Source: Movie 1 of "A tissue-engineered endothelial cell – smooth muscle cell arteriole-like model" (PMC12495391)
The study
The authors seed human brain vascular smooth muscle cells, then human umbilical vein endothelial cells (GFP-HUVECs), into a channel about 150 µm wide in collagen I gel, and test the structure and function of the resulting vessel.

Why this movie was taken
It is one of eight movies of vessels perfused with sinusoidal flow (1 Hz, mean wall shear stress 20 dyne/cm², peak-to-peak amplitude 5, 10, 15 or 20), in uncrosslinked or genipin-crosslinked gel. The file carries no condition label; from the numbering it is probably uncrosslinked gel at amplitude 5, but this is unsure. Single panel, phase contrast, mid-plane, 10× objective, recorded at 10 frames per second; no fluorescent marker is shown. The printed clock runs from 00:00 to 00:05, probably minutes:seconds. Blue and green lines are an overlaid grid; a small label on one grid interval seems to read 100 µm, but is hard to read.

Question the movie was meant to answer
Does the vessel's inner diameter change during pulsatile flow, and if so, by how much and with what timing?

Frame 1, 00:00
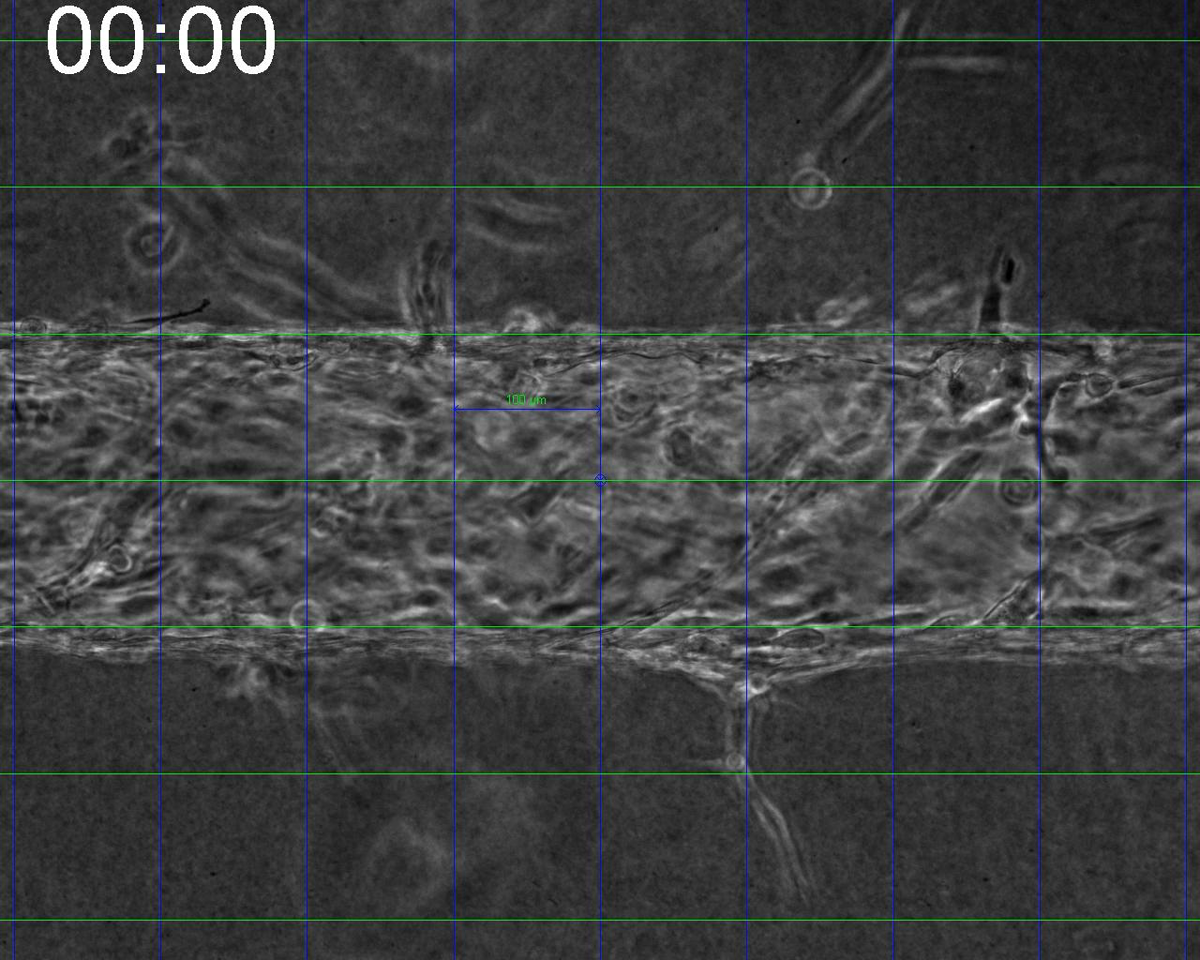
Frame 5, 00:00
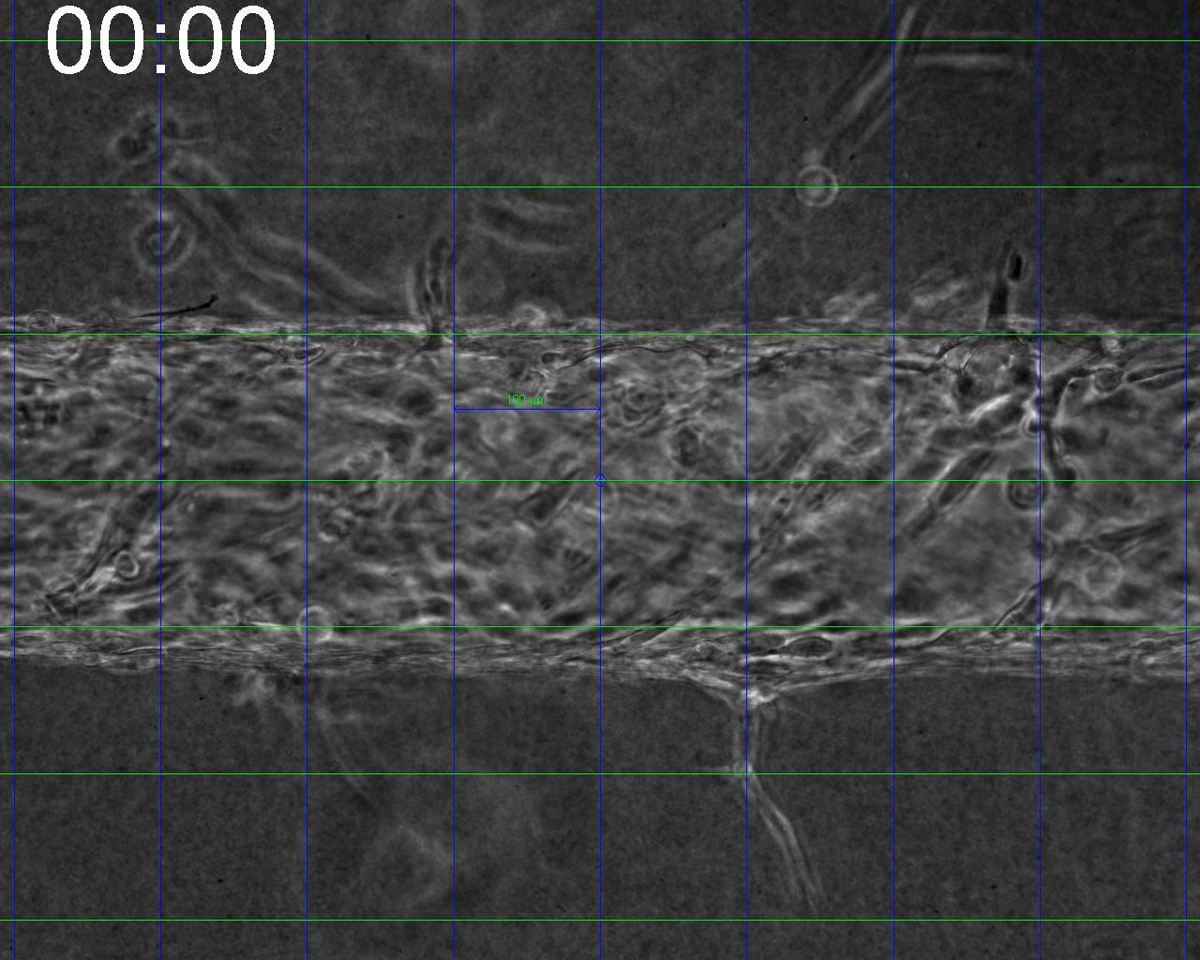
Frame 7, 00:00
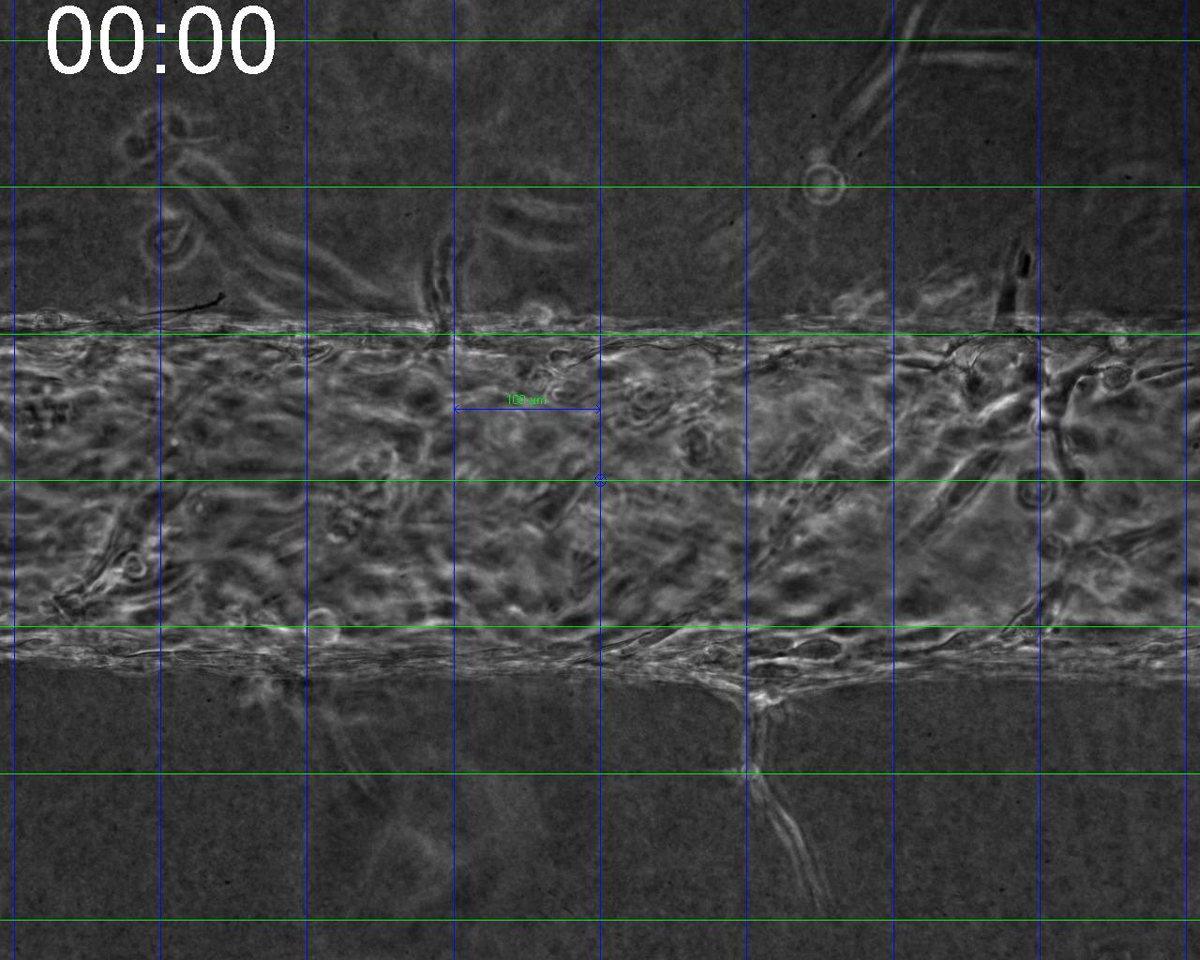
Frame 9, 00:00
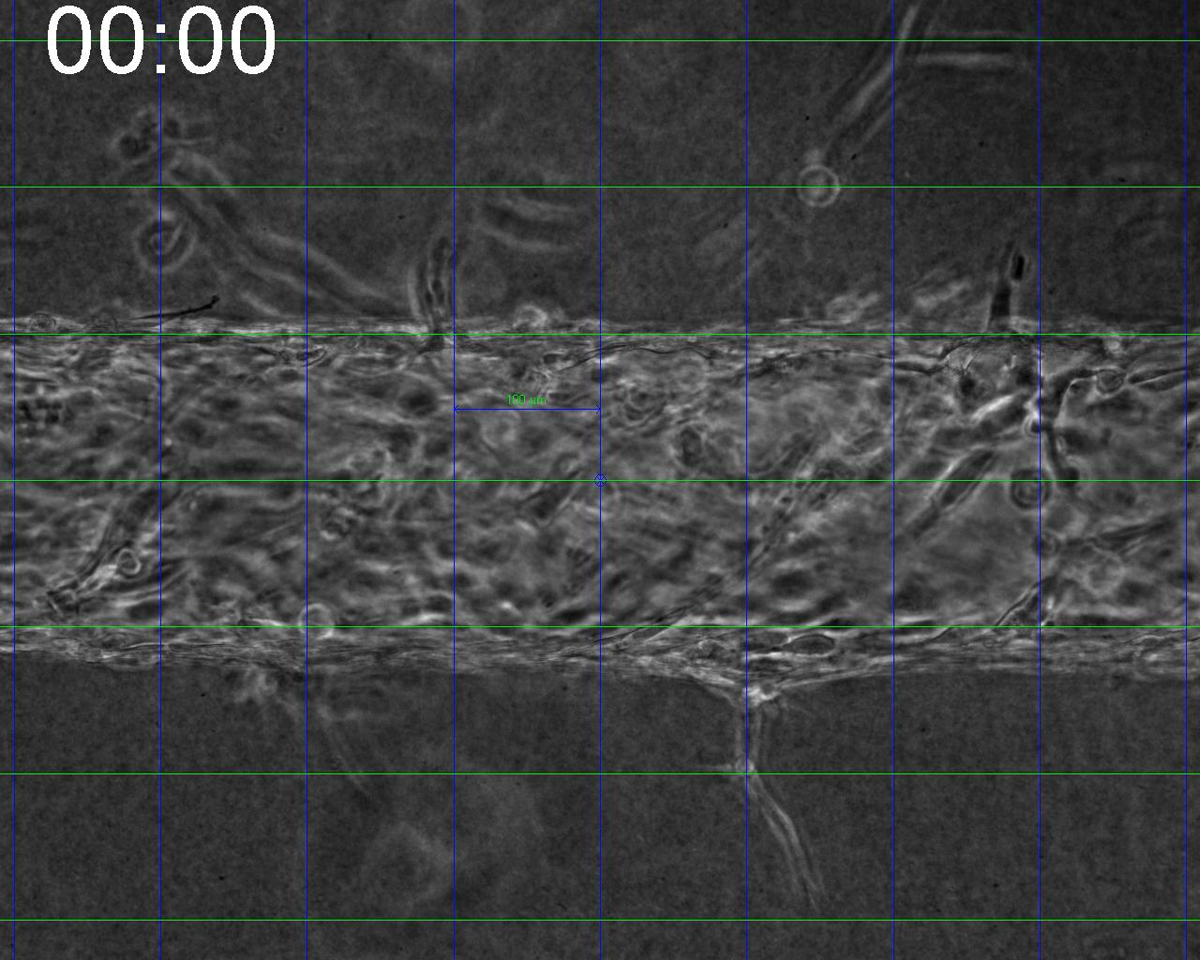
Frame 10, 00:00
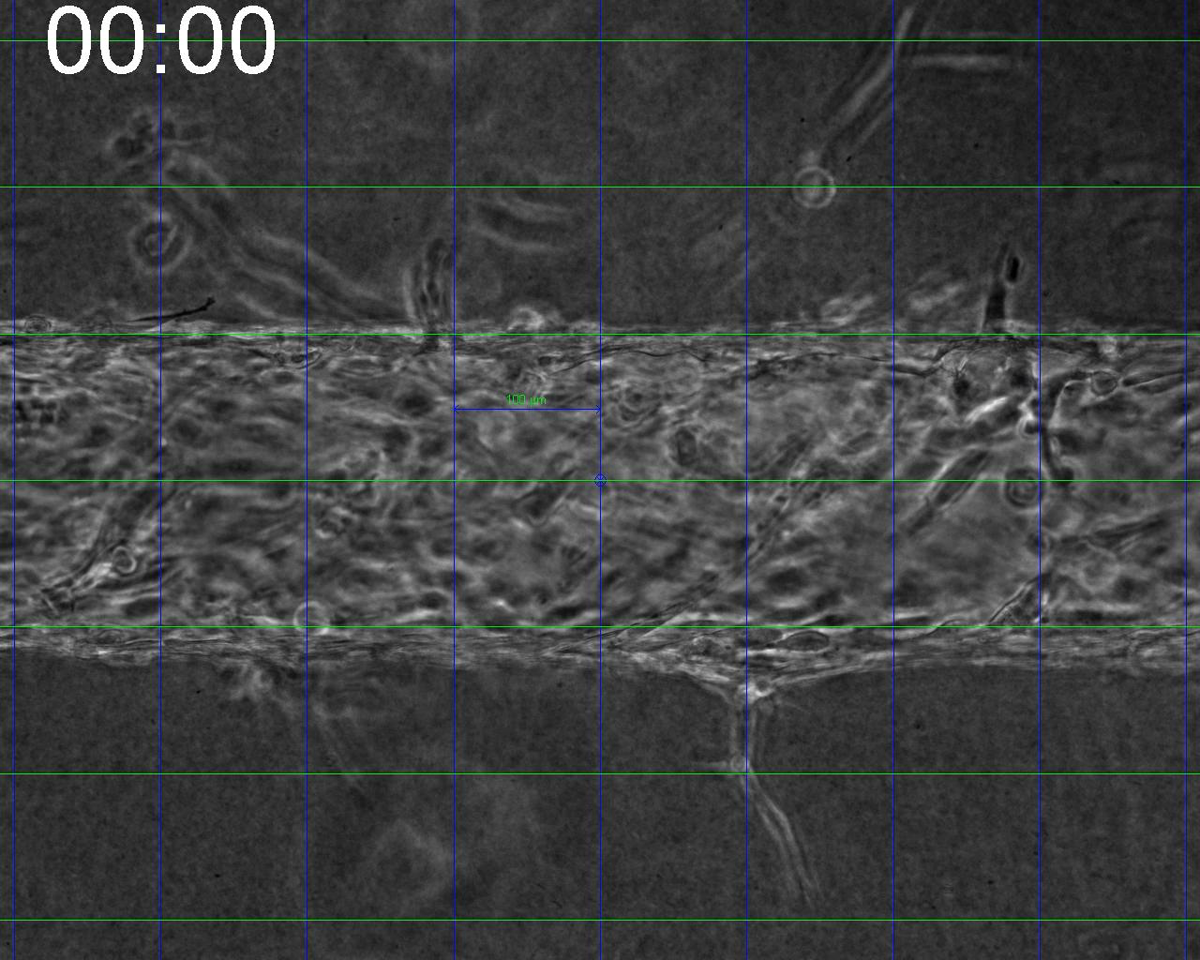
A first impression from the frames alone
Extra width at mid-cycle matches elastic distension by the mean pressure. The vessel is roughly 205-210 µm wide between wall bands, although the channel was about 150 µm. If the drive is 5 peak-to-peak around a mean of 20, and pressure follows flow linearly, the 15 µm pulse predicts about 60 µm of distension from the mean load. Subtracting it gives about 145-150 µm, close to the cast channel. The width may therefore be mostly reversible inflation rather than matrix digestion or permanent remodelling. The match could be chance. If the perfused flow was set for 150 µm, the real mean shear would be well under half the nominal value.

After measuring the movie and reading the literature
Wide vessel: inflation sum fails in sister movies
One engineered vessel is about 50 µm wider inside than the wire it was cast around and pulses by about 14 µm, but the sum that blames this extra width on pressure works in only one of four movies of that vessel, and the real cause was never tested because no movie shows it without flow.

The deciding test is missing: no movie shows this vessel without flow or before perfusion, and pressure was not reported. What follows tests only whether the first reader's sum is evidence for elastic inflation.

The pulse is real: 14.0 ± 0.3 µm over nine cycles. For inner width I rely on the authors' plot, ~195-213 µm around 202.

The sum fails its own check in sister movies. Movies 1-4 show one vessel, recognisable by its sprouts and gel cells, at four amplitudes. If width followed flow in proportion, each should return the same rest width. They give 148, 166, 170 and 178 µm: only 1 of 4 lands near 150. In 36 troughs the narrowest width does not fall as the nominal minimum flow falls. Registration puts it within about 1.5 µm across movies, with weak matches in the last two; edge detection puts it about 5 µm wider there. Fig. 4C also shows level troughs. Finally, the cast channel corresponds to the outer edge of the muscle layer, which the paper gives as ~150 µm. Here it averages ~236 µm by eye, so the subtraction would leave ~180 µm.

Several results cut the other way. The pulse flattens with amplitude (14.0, 21.6, 27.5, 30.8 µm), and its second harmonic grows from 0.06 to 0.25. If the pump fell short at high amplitude, the first movie would be the most reliable one and the first reader's estimate would gain. A drive or gel lag could also hold troughs up. The uncrosslinked and crosslinked outer widths differ roughly as the stated stiffness does, as inflation predicts, although genipin also prevents remodelling by the Methods. The whole field shifts about 11 µm along the vessel each cycle, and motion fades slowly into the gel, so simple pressure estimates are crude.

Passive, stiffness-dependent stretch is the paper's own conclusion, and the same 150 µm template gave linear static distension in PMC6764995. The cause of the large baseline width is open: inflation by constant pressure, remodelling, creep and a wide start all remain. The 150 µm match is most likely chance (~75%).

The shear caveat is conditional: 50 µL/min gives 7-10 dyne/cm2 at 205 µm, but the Discussion says flow was calculated from measured diameter. If the figure's '±' is literal, the ±20 troughs approach zero flow at ~195 µm; if peak-to-peak, they do not.

Every statement about width rests on one uncrosslinked vessel and one crosslinked vessel.

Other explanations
(a) Mostly elastic inflation, including by a constant back-pressure: ~30%. For: crosslinked/uncrosslinked ratio above; possible pump roll-off. Against: sum fails in 3 of 4 movies; rough linear estimate needs ~200-300 Pa, more than half the Poiseuille drop at 205 µm and 50 µL/min (138-192 Pa over 1 cm, assumed viscosity 0.72-1 cP); sister vessels in softer gel widened only ~18% for a threefold head. (b) Digestion or remodelling of uncrosslinked gel: ~30%. For: Methods say genipin allows perfusion without collapse or remodelling; cells lie in the gel. No time course exists. (c) Creep or set from earlier loading: ~25%. Threshold edges ~5 µm wider in s003/s004 and drift of 0.3-2.2 µm per 10 s are compatible; order of filming is unknown. (d) A wider channel from the start or another cause: ~12%. (e) Scale error: <3%; the same grid serves the narrower crosslinked vessel and the authors' axis agrees. (f) Non-sinusoidal drive (second harmonic 0.06 to 0.25) is compatible with all and undermines any extrapolation, mine included. (g) Whole-gel movement: the ~11 µm axial shift and slow fall-off of motion (sprout 6.6 µm at ~240 µm from the axis, where 1/r from the wall predicts ~3.5) show that the gel does not behave as a simple infinite elastic medium; the simple pressure estimate is therefore only an order of magnitude.

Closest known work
PMC6764995 (opened) is nearest: same 150 µm template in collagen I, static pressure raised two- and threefold, diameter linear with pressure and dependent on stiffness (~6% in crosslinked 7 mg/mL, ~18% in 5 mg/mL). Differs: no smooth muscle, no dilation test in uncrosslinked 7 mg/mL gel, no zero-pressure width in the parts read. PMC9764810 (opened by keyword): fluid pressure deforms soft channels and adds to diameter variance, so flow must be corrected per vessel; the general shear caveat is thus known. PMC12495391 (source, opened). PMC9957210: search abstract only. Left as new: no mechanism; only the remark that in one vessel the plotted trough stays level while the peak rises.

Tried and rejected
Half-maximum edges disagreed with the eye and between positions in the uncrosslinked vessel; they and the 'outer unloaded' values from them are dropped. Threshold edges include neighbouring cells at some positions and overstate width; position x315 in a check is unusable (trough 243-260 µm, no order). Tracking s003/s004 with s001 templates decorrelates at peak, so pulses come from templates within each movie (3 of 4 tracks usable in s004). The crosslinked pulse was not tracked to sub-pixel precision; its small size rests on one-pixel edge steps and Fig. 4. A check returned nothing and was repeated. My first version called pulse against amplitude 'linear' and the trough 'the same within 1.5 µm'; the points curve and the edge method gives ~5 µm wider, so both are narrowed. Phase against flow cannot be tested: no flow trace. Searches 20-22, 29, 30, 38 found no zero-flow width for this model.

